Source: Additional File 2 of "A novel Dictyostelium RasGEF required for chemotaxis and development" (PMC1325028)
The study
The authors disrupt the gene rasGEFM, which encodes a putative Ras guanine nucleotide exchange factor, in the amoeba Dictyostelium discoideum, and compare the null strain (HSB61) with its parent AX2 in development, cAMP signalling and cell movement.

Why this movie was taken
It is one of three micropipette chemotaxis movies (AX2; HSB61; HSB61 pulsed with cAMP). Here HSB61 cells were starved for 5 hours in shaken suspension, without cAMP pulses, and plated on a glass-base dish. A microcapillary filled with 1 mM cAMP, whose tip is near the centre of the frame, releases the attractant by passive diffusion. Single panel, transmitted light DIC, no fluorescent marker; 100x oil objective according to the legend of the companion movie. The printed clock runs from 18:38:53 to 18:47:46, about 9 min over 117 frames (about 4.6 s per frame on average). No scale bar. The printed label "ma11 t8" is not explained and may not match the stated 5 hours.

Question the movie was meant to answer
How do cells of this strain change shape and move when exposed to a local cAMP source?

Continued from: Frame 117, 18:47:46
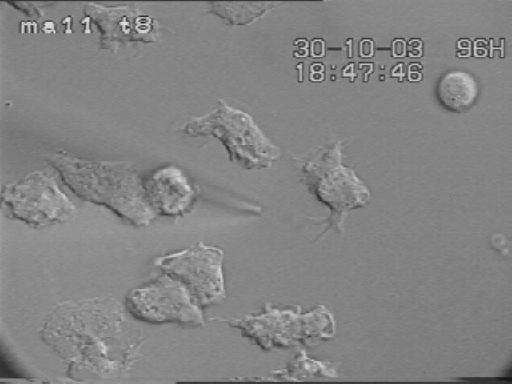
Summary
In starved Dictyostelium, cAR1 and its G protein normally read cAMP. Ras/PI3K signalling then favours actin assembly on the source side, while myosin II contracts the rear and restrains other protrusions. None of these molecules is labelled here, so I infer them from shape.

From 18:38:53 the HSB61 amoebae ruffle on several sides, and fronts form and collapse within tens of seconds. By 18:41:28 a linked pair of bodies becomes one cell, but its tipward front soon turns across the gradient. At 18:43:13-18:44:04 one amoeba builds, loses and rebuilds a wedge pointing mostly across the gradient, so polarisation itself works.

From about 18:45:42 several separated amoebae bring their bodies along behind source-facing fronts. The one opposite the tip comes about three and a half round-cell diameters nearer in under two minutes. The shaft cell, the amoeba behind it and the left cluster cell each come roughly two nearer between 18:45:21 and the end. Others turn across the gradient, stall or leave, and one round cell never responds. By 18:47:46 more cells lie around the tip than at the start, but their protrusions still compete and a front beside the shaft has collapsed.

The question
HSB61 cells change shape vigorously and can move toward cAMP, but their response is late, uneven and poorly focused. Early tipward lobes vanish without net advance (18:39:33, 18:42:28), and an established front ignores the source direction (18:43:13). The best evidence for guidance is 18:45:42-18:47:46. Agreement among four cells makes chance less likely, though contact and guidance along the shaft remain possible.

The companion movies sharpen this. AX2 cells are smooth and elongated (median length about twice width, against 1.4 here) with few side projections, and one brings its front to the tip within about a minute. Pulsed HSB61 cells have smoother outlines than these, and several elongate and gather at the capillary, while others stay broad. So the unpulsed strain falls short of AX2, and the pulsed cells do better. The comparison is not clean: the printed labels suggest 8 hours of starvation here, 5 for AX2 and 10 for the pulsed cells, so time and pulses change together. With one movie per condition, a capillary that is moved in the companions, and no measured gradient, none gives a secure chemotactic index.

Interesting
1. Consistent source-directed movement appears only after nearly seven minutes. The cell opposite the tip enters late, so it may simply be a responsive arrival. But the shaft cell and the left cluster cell are in view throughout, so their switch is a real delay: the gradient may have built slowly or the cells gained sensitivity. Moderate confidence in the delay, low in its cause. Test: add a dye to the pipette, image a Ras-GTP reporter, and reposition the tip beside cells.

2. Curved ruffles resembling macropinocytic cups recur (18:40:33, 18:44:27, 18:44:50, 18:46:04). Axenic strains such as AX2 lack the RasGAP NF1, which enlarges Ras/PIP3 patches and fluid uptake, and similar patches in starving cells have been interpreted as macropinocytic (PMC6304742). Feeding-type structures may therefore compete with pseudopods, perhaps because development is incomplete; AX2 shares the NF1 loss yet looks smoother. Low to moderate confidence; folded ruffles look similar. Test: fluorescent dextran uptake, a PIP3 reporter, and cAR1 expression with and without pulses.

3. Two bodies joined by a thin link become one (18:40:33-18:41:28), with the spread area of one ordinary cell. This could be a stretched cell recovering, or half-sized daughters re-merging. Dictyostelium cells kept off a surface can furrow yet fail final abscission (PMC5735089), and these cells came from suspension. High confidence in the merging, low in its origin. Test: label nuclei and myosin II, follow the cells from before the link forms, and compare its frequency in AX2.

